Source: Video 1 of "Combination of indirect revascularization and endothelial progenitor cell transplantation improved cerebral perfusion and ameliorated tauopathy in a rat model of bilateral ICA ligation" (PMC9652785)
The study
The authors tie off both internal carotid arteries in male Wistar rats (BICAL) as a model of chronic cerebral ischemia. One week later some rats get encephalo-myo-synangiosis (EMS) on the left: the temporalis muscle is laid on the exposed brain, with or without added human endothelial progenitor cells, SDF-1 or its antagonist AMD3100.

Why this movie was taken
It shows the cortical surface vessels and blood flow in living, anaesthetised rats about 3 weeks after BICAL (2 weeks after EMS in treated rats). A 3 × 3 mm cranial window medial to the EMS site and behind the coronal suture is filmed with a capillary videomicroscope and monochrome camera; no fluorescent marker is described. The caption mentions BICAL, the EMS side and the non-EMS side, so the file probably joins several clips; their order, and whether a control is included, are unsure. The native field is 684 × 437 µm; the scale in this file and the real frame interval are not given.

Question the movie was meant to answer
How do the density of cortical surface vessels and the movement of blood in them compare between conditions and brain sides?

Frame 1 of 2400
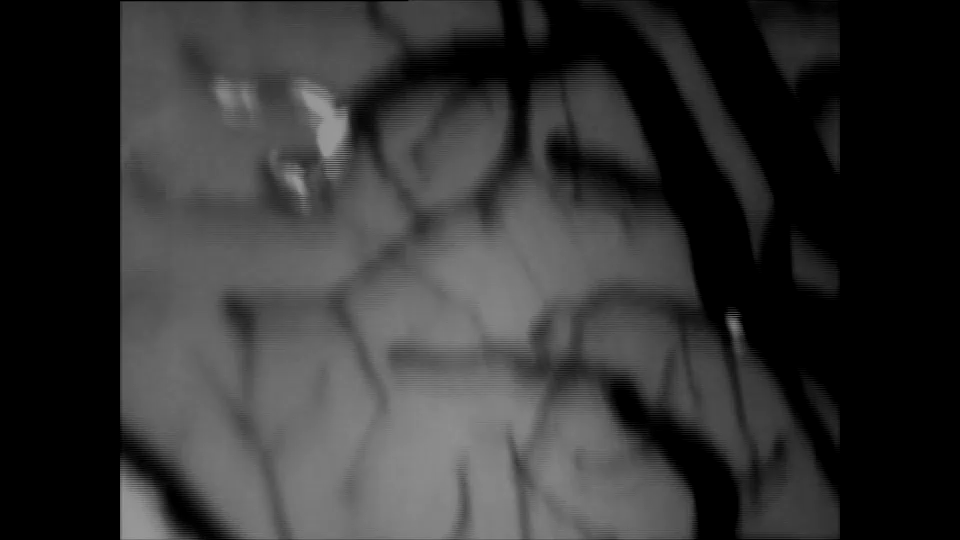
The pial network spreads blood over the cortical surface. Arteries branch into arterioles, which dive into the cortex to feed its capillary bed, and venules rise again to drain into surface veins. With no label, haemoglobin makes the contrast: red cells absorb light, so a vessel appears only where it holds blood, and a plasma-filled or collapsed one would be missed.

Here the cortex has several wide, blood-filled trunks running side by side, probably veins, although calibre alone cannot separate them from arteries. Thinner vessels join into loops and polygons between them, the kind of interconnection that in other work lets pial arterioles reroute blood around a blocked supply. Some branches end bluntly at a dark tip, as where a vessel turns down into or up out of the cortex. Between these, large patches of tissue show few fine vessels, though deep capillaries would be hard to see.

Tying both internal carotids leaves the forebrain dependent on the vertebrobasilar supply and collaterals, so flow may be slow even where vessels are full. The experiment asks whether muscle laid on the brain, with or without progenitor cells, adds vessels and restores flow. This still shows that vessels are filled, but not their speed or direction, and the condition is unidentified.

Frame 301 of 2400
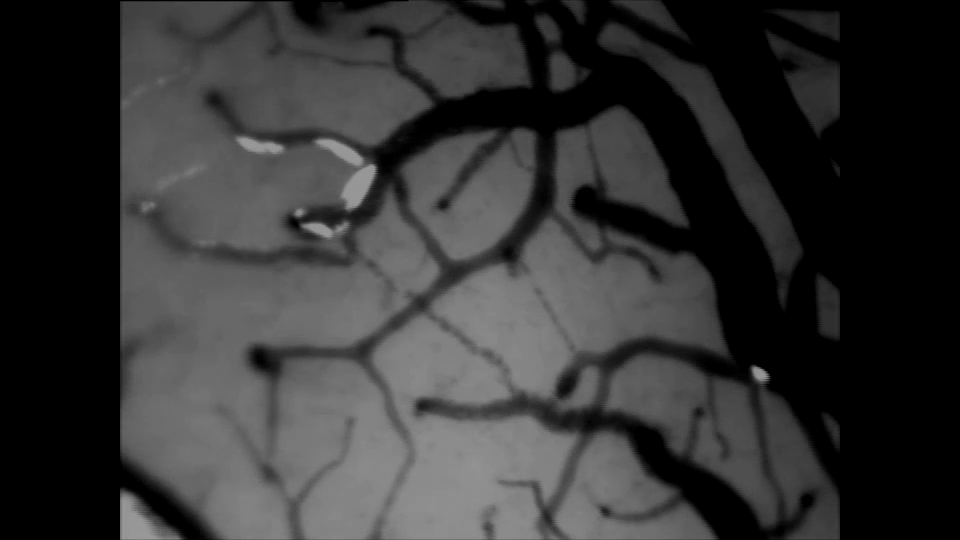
The same pial vessels stay filled throughout, with no branch gained or lost, while the cortex makes regular excursions of one shape about 80 frames apart and drifts in and out of focus, as breathing would move the brain. The caption reads "3 weeks after BICAL", so this is probably the ligated brain without EMS.

In focus, the blood itself shows structure, and the structure moves. Red cells in the long grainy tributary run steadily from its blunt tip toward the wide trunk, and cells also leave the blunt ends of two shorter branches toward the arched branch of the large trunk. These round-ended stubs are therefore venules surfacing from the cortex. The finest vessels are beaded, consistent with single-file cells separated by plasma. One that passes beneath a smooth vessel carries its beads into the tributary at less than half the tributary's speed. Drainage persists after carotid ligation, then, although the unknown frame interval prevents a real speed.

My earlier note made the tissue look too sparse: blur had hidden thin vessels that cross between the larger branches.

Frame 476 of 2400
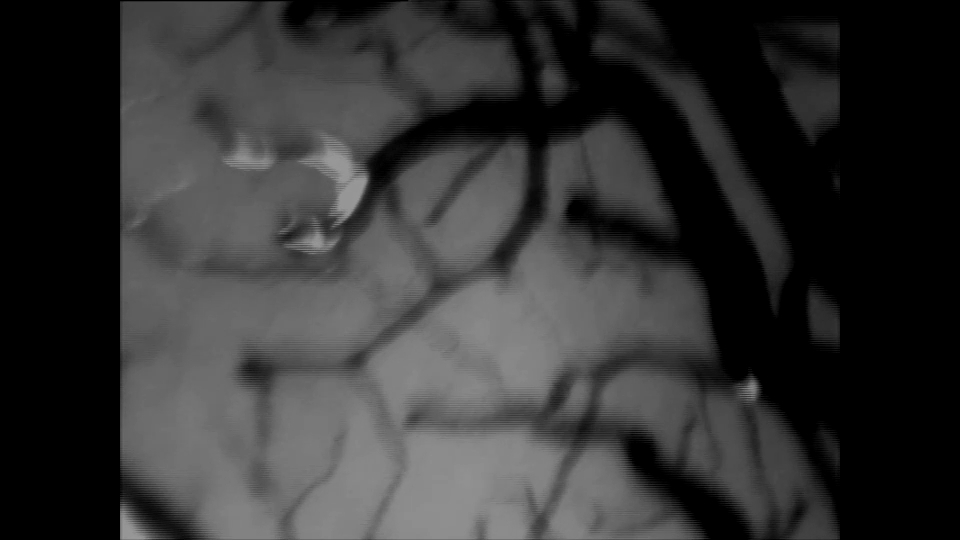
The cortical surface network keeps its layout, and its vessels now sort into two probable kinds by how the blood looks and moves. In the sharpest view, shortly before this frame, red cells look coarse and clumped in the arched branch, the short blunt-ended stub beside it and the long tributary below. The vessel crossing the arched branch stays smooth and even as it divides. Because both kinds are in focus together, blur alone cannot explain the difference.

The grainy vessels are venules: red cells still run from the blunt tips of the stub and the tributary toward the larger trunks, as they did before. No movement can be followed in the smooth, paler tree, which is probably an arteriole whose faster flow disperses its cells, ending in a dark tip where it may dive into the cortex. Low shear in the venules could let cells aggregate, but they keep moving and are not stalled. Whether ligation slowed them cannot be told without a real time scale and a normal cortex.

One polygon I called interconnected may partly be this crossing, not a true connection. Thin vessels fade now only because brain movement has again shifted focus; they had reappeared after an earlier blur.

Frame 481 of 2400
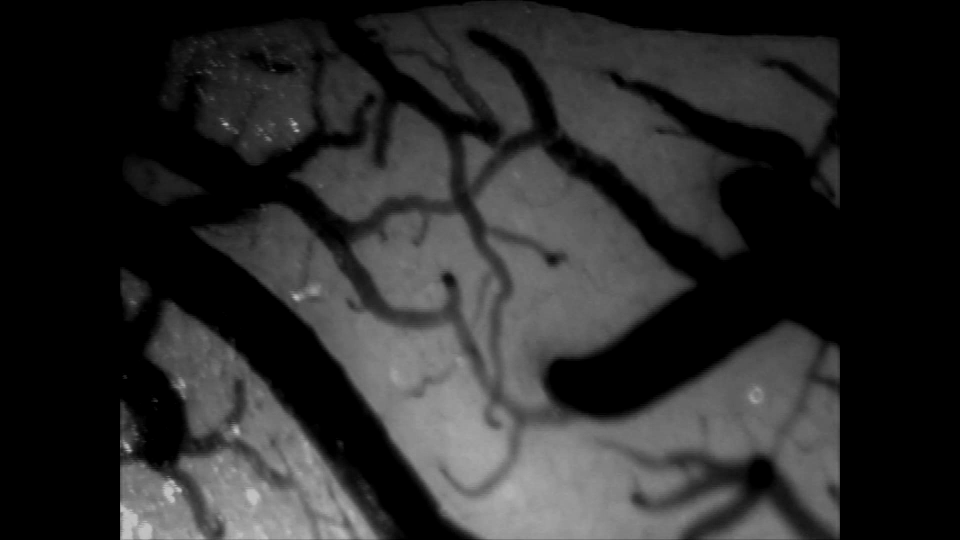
The movie has cut to another patch of cortex, so the changed network is a different place, side or animal, not vessels that grew within five frames. No caption identifies its condition yet.

Here the pial vessels between the wide trunks form more visible links than in the first field. A slender, winding vessel runs down the middle and meets or crosses a side link joining two larger branches. Below it, fine vessels curl, run in parallel and end in hooks. Several branches converge on one dark spot, probably a venule rising from the cortex or another vessel seen end-on where it passes through the surface. The very wide, round-ended trunk is probably a vein surfacing from below.

Winding, linked small vessels could reflect collateral remodelling after carotid ligation or EMS, but normal pial variation and this field's sharper focus could also explain them. Some medium-sized branches look faintly mottled by red cells; flow speed remains unmeasured.

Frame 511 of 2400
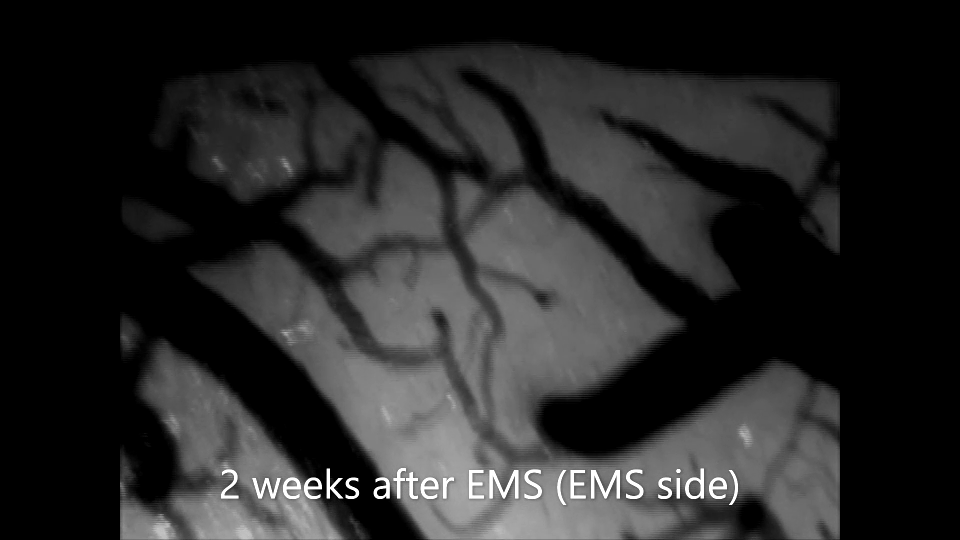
The cortex now has an identity: the caption reads "2 weeks after EMS (EMS side)", so this is the treated hemisphere, about 3 weeks after carotid ligation and matched in time to the first clip. The caption does not say whether progenitor cells, SDF-1 or AMD3100 were added.

The pial network itself does not change. The linked branches, hooks and wide trunks keep their arrangement as the brain shifts as a whole, and the fine vessels fade and return with focus, so none has opened or closed. The movement probably comes from breathing or camera drift.

The window lies medial to the graft, so these are probably the cortex's own vessels rather than muscle vessels. In other indirect bypasses, muscle and ischemic brain release angiogenic factors such as VEGF, which could enlarge nearby collaterals, but a single time point cannot show that here. The widest trunks hold enough blood to look opaque, which hides any flow inside them.

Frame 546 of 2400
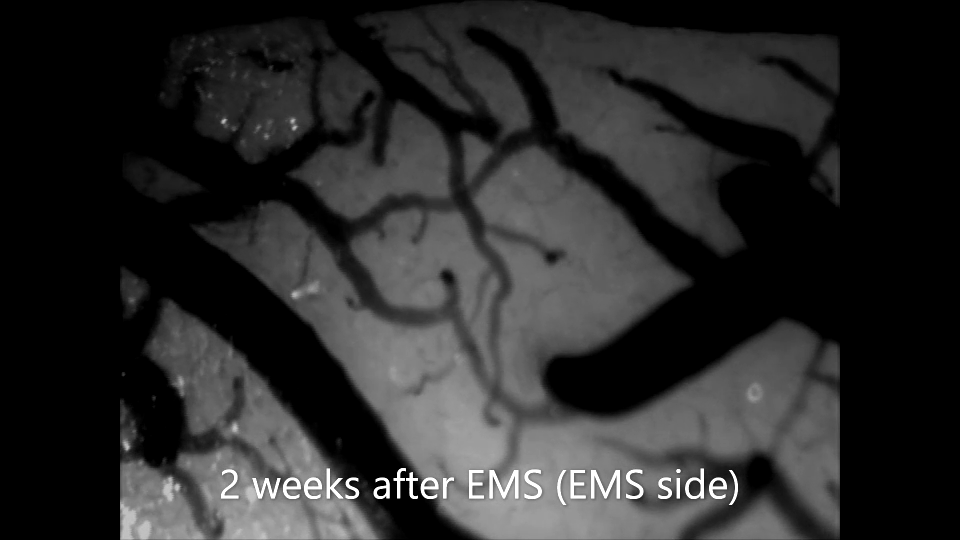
The treated cortex holds the same vessels throughout, but the brain finishes one slow outward drift, falls back quickly and then lies almost still, so blood in the smaller branches can be judged more fairly. A brief movement followed by rest fits a breath and the pause after it, though heartbeat or handling could also contribute.

Once settled, the side links and winding middle vessel carry fairly smooth, even columns of red cells. The faint mottling I noted earlier was therefore probably partly motion and blur in these branches. Coarse texture is not absent on this side, however: the broad branch that runs from the upper side link into the round-ended trunk keeps a scalloped, uneven edge even at rest, somewhat like the probable venules of the ligated-only clip. Even columns would fit faster flow that disperses red cells, but focus, vessel type and exposure differ between clips, and no cell can be followed here.

The lower hooks and the short branch beside the widest diagonal trunk are now distinct. They came into focus rather than filled or sprouted, because growth takes days and the larger vessels sharpened with them.

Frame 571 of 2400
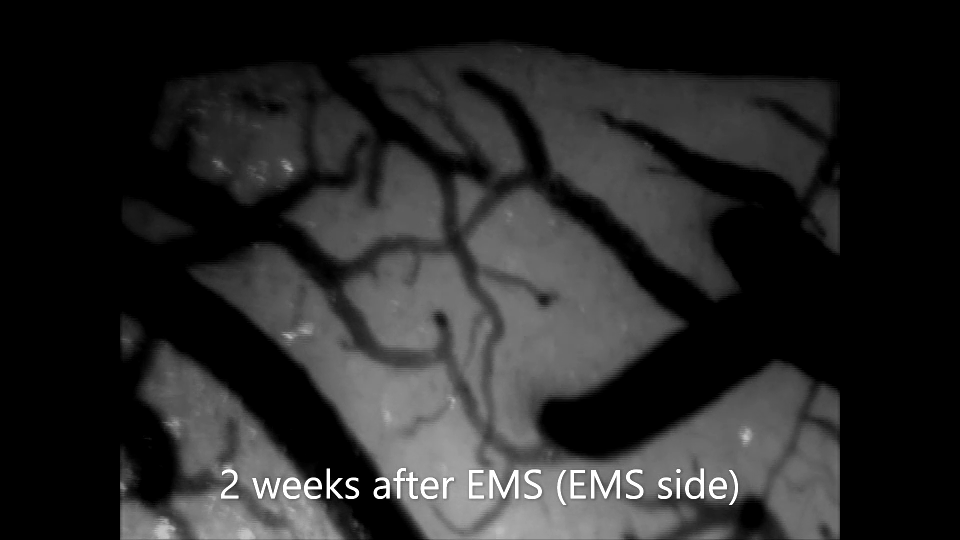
The treated cortex keeps its pial circulation filled through another excursion: every branch that can be compared before and after still holds blood, with no evident change in calibre. The brain moves fast mainly along one axis and then drifts slowly the same way. This repeats, about 56 to 60 frames later, the excursion that began before the first still period, with the same fast start and slow drift. Since that one returned to rest, this displacement need not be a lasting one, and a regular repeat of the same movement fits breathing better than handling.

During the fast phase, the side links crossing the direction of motion almost vanish while vessels running along it stay dark. That pattern is motion smear, not emptying, and the links are back once the tissue slows.

The shift also uncovers a fine U-shaped vessel below the lower hooks, previously behind the caption. It appears to continue the small branch descending there, so this winding network extends further than I could describe, but the loop is not new growth. Red-cell columns remain fairly even; too few sharp frames fall here to follow cells.

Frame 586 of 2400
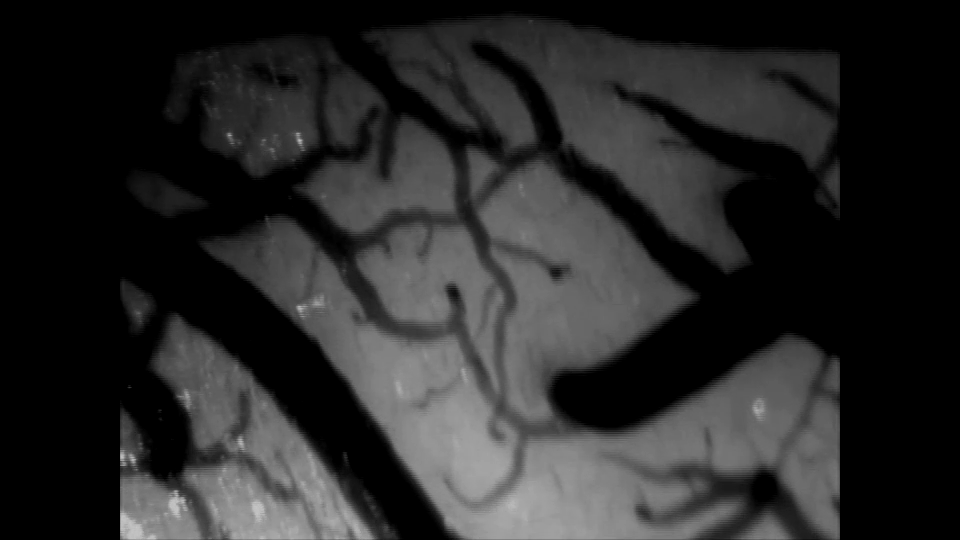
The treated cortex keeps its pial vessels filled, with no visible opening, closure or calibre change. The brain slips slightly further, then snaps back the opposite way and blurs. This is the return half of the excursion seen at the last frame, and its quick fall after a slow drift copies the earlier one, which favours breathing. Vessels sharpen again as the tissue slows, so the brief fading is not lost perfusion.

With the caption gone, the U-shaped vessel clearly belongs to the winding network. It descends from the junction where the middle vessels meet, then curves back to a thin, fading end. From that junction a short branch reaches the underside of the wide, round-ended trunk. If it joins that probable vein rather than passing beneath, part of this network may be drainage, which weakens my suggestion of arterial collateral remodelling.

Several branches also radiate from the dark spot, supporting a venule collecting blood where it surfaces, though a diving vessel remains possible. Too few frames fall here to give flow direction, so neither drainage nor supply is established.

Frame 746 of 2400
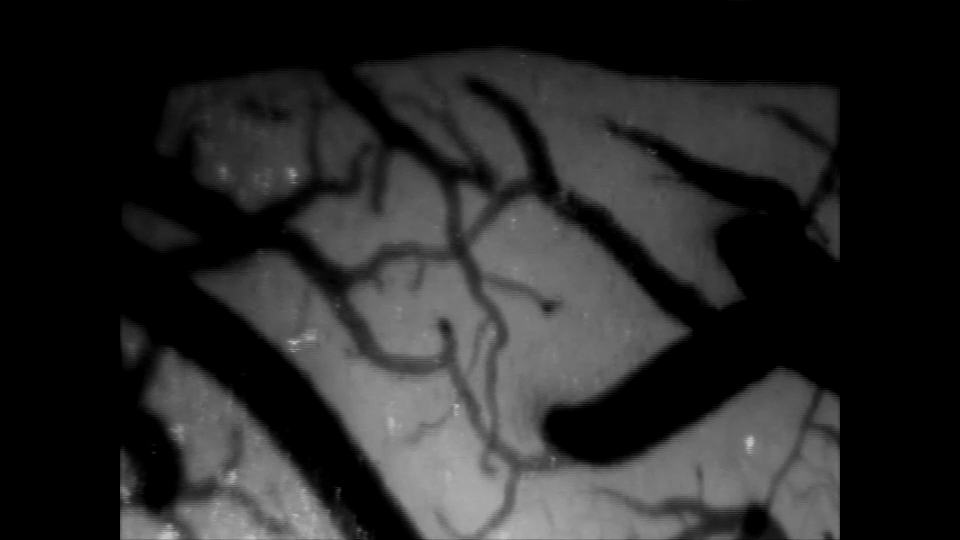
The treated cortex keeps its pial circulation filled and its vessel calibres steady while the brain completes two excursions and nears the end of a third, 56 to 60 frames apart. Each starts with a fast, smeared shift, drifts further along one axis, snaps back, and is followed by rest. A movement this regular is what ventilation should produce, since breathing can rock the head or change the brain's venous volume.

Red cells can now be followed between the shifts. In two branches beside the dark spot they run toward the spot, so these are tributaries and the spot is where venous blood collects, not an arteriole feeding them. In the short branch beneath the wide, round-ended trunk, cells move away from the trunk toward the junction below the winding vessels. That branch therefore does not drain the network into the trunk; it probably passes out from beneath it.

The wide, probable veins show no clear swelling or narrowing between positions. The side links fade only during the smeared shifts and come back unchanged, so the network has not been remodelled. Their red-cell columns still look fairly even and no cell can be followed in them, perhaps because flow there is too fast.

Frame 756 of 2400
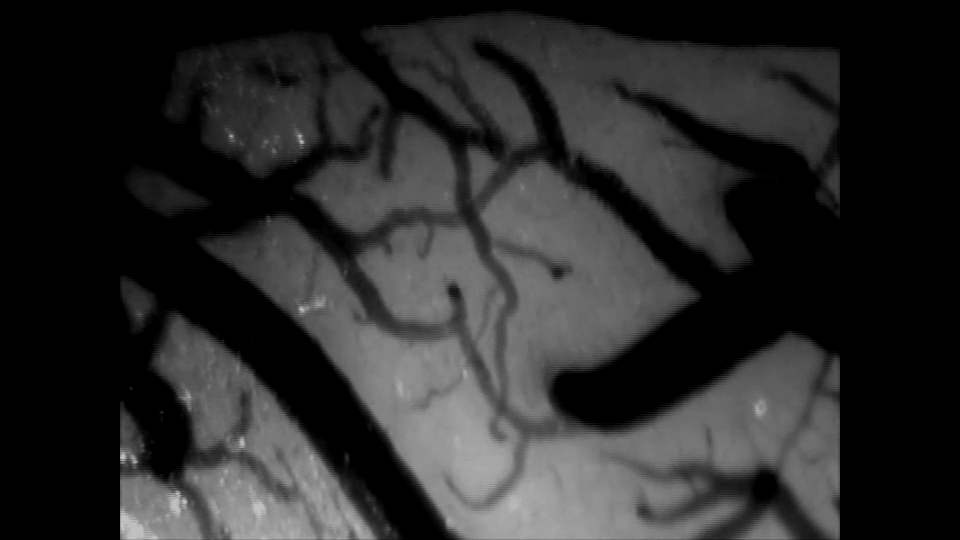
The treated cortex completes the excursion it was making at the last frame: the brain snaps back within about five frames, then lies almost still. Another out-and-back movement on the same schedule, followed by rest, fits the short breath and longer pause common in anaesthetised rats and strengthens the breathing explanation, though the true frame interval is unknown.

The pial circulation rides through it unchanged. The wide diagonal trunk, probably a vein, keeps the same calibre before and after the return, and the side links stay filled, so nothing suggests that this movement empties or compresses surface vessels.

The return also brings the U-shaped vessel and the branches around the dark spot back into view. One of these branches has its own dark, blunt tip, as if it too passes through the cortical surface there. Red cells in it had been running from this tip toward the spot, so it is a small venule bringing blood up from deeper tissue to join a larger one.

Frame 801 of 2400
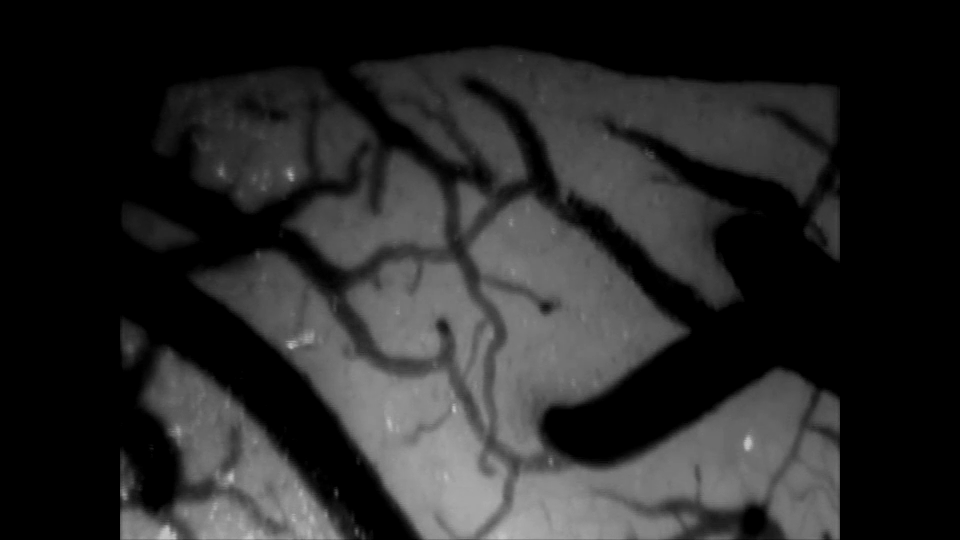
The treated cortex keeps its pial circulation filled and its calibres steady through a short rest and the outward half of another excursion. The brain creeps slightly one way, then jumps in the opposite direction with brief smear and drifts on that way up to the current frame. The same shape has come at 52 to 60 frame intervals throughout this clip, so breathing explains it better than handling or drift.

The dark upper margin, probably the window's bone or dural edge, travels almost exactly as far as the vessels beneath it. If it is bone, each breath rocks the head relative to the camera rather than swelling the brain inside the skull, so my earlier idea that breathing acts through cerebral venous volume now looks weaker.

The U-shaped vessel and the branches below the dark spot are only partly out of view, not closed. In the branch above the spot, red cells still run toward it, as expected of drainage. The side links carry fairly even red-cell columns, while the broad branch entering the round-ended trunk looks ragged and granular in the same view. Coarse red-cell texture therefore occurs on the treated side too.

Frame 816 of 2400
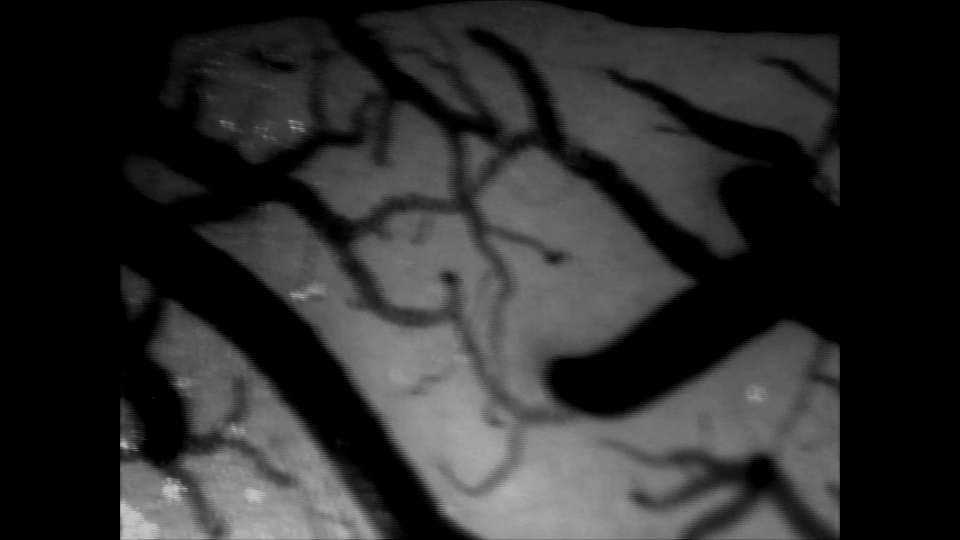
The treated cortex keeps its pial circulation filled while the field travels back in two steps. A fast, smeared shift is followed by a brief near-rest, then a second shift in the same direction, completing another breath-like excursion. The probable bone or dural margin again moves with the vessels, which favours the head rocking over the brain swelling.

The U-shaped vessel returns to view still filled, and the wide diagonal trunk shows no clear calibre change, so the shift has not visibly compressed either. More of the network around the dark spot is now exposed: slender branches and two broader ones meet there, one side branch ending in its own blunt tip. Because red cells in two of these branches were already seen to run toward the spot, this is a confluence of venules, and the broader limbs probably carry the collected blood away. The finest vessels fade with motion and focus, not demonstrable flow loss; this interval is too short and blurred to follow cells again.

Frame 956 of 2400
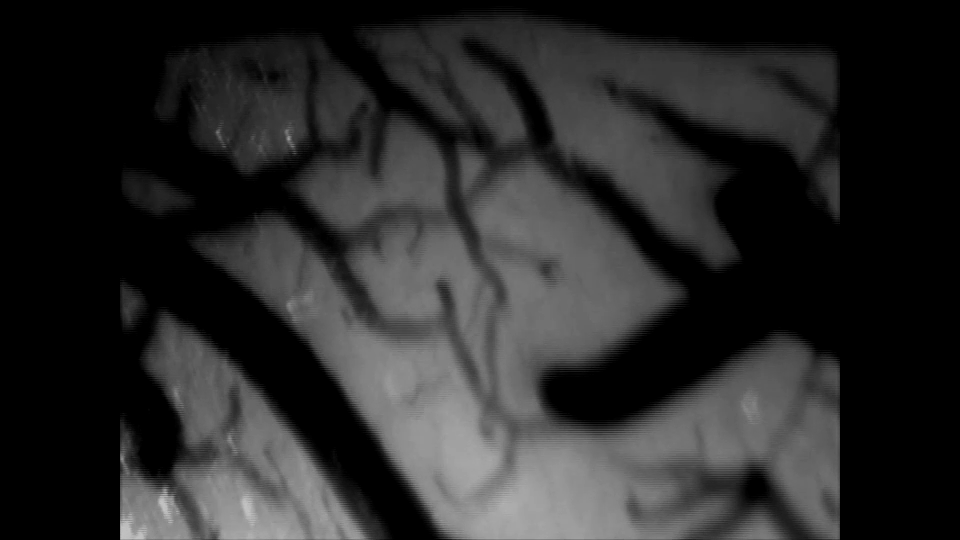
The treated cortex keeps its pial circulation filled while it completes two more excursions, about 60 frames apart, around the same position. This regular recurrence fits breathing, and the probable bone or dural margin again travels with the vessels, so a rocking head remains likelier than a swelling brain.

Between swings, the sharpest views show a possible bypass within the network. A curved link leaves a medium branch, meets a vessel just below its dark tip, and that vessel descends to the junction beside the wide, round-ended trunk. Red cells reach this junction from two sides: from the thin end of the U-shaped vessel and from the short branch beneath the trunk. If the junction is real, blood must leave it through the winding middle vessel or the vessel leading up to the dark tip, so a venule draining from the tip into the trunk is not supported. Cells in those two and in the curved link could not be followed. Branches around the dark spot still carry cells toward it.

Short twigs also hang from the upper side link, probably turning into the cortex. They were faintly visible before, so they are not new sprouts. The curved and side links now fade because they cross the motion, not because they have emptied.

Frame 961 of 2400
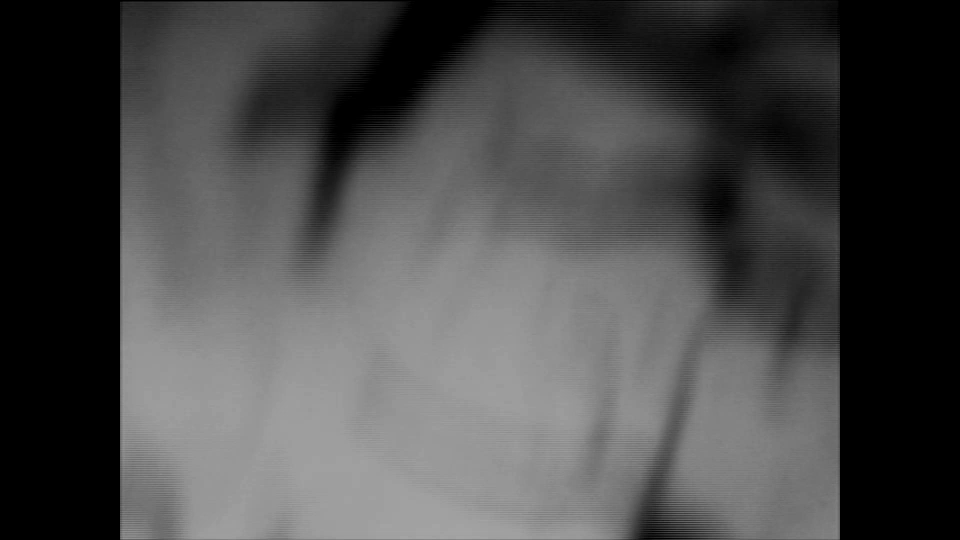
The movie has moved to another stretch of cortex, because the winding middle vessel, its side links and the wide diagonal trunk are all replaced within five frames, far too abruptly for vessels to close or regrow. No caption identifies the condition yet. It could be the untreated side or another animal.

This pial circulation contains at least one wide, blood-filled trunk, probably a vein, which narrows or gives off a branch, and several thinner vessels running roughly parallel to one another. That shared direction need not be anatomical: strong smear along one axis preserves vessels lying along the motion and erases those crossing it, as it did to the treated side's links. Defocus probably adds to this, since the blur lasts several frames with little displacement.

The pale tissue between vessels therefore cannot be read as sparse or poorly perfused. Fine branches, calibres and red-cell texture must wait until this brain surface settles.

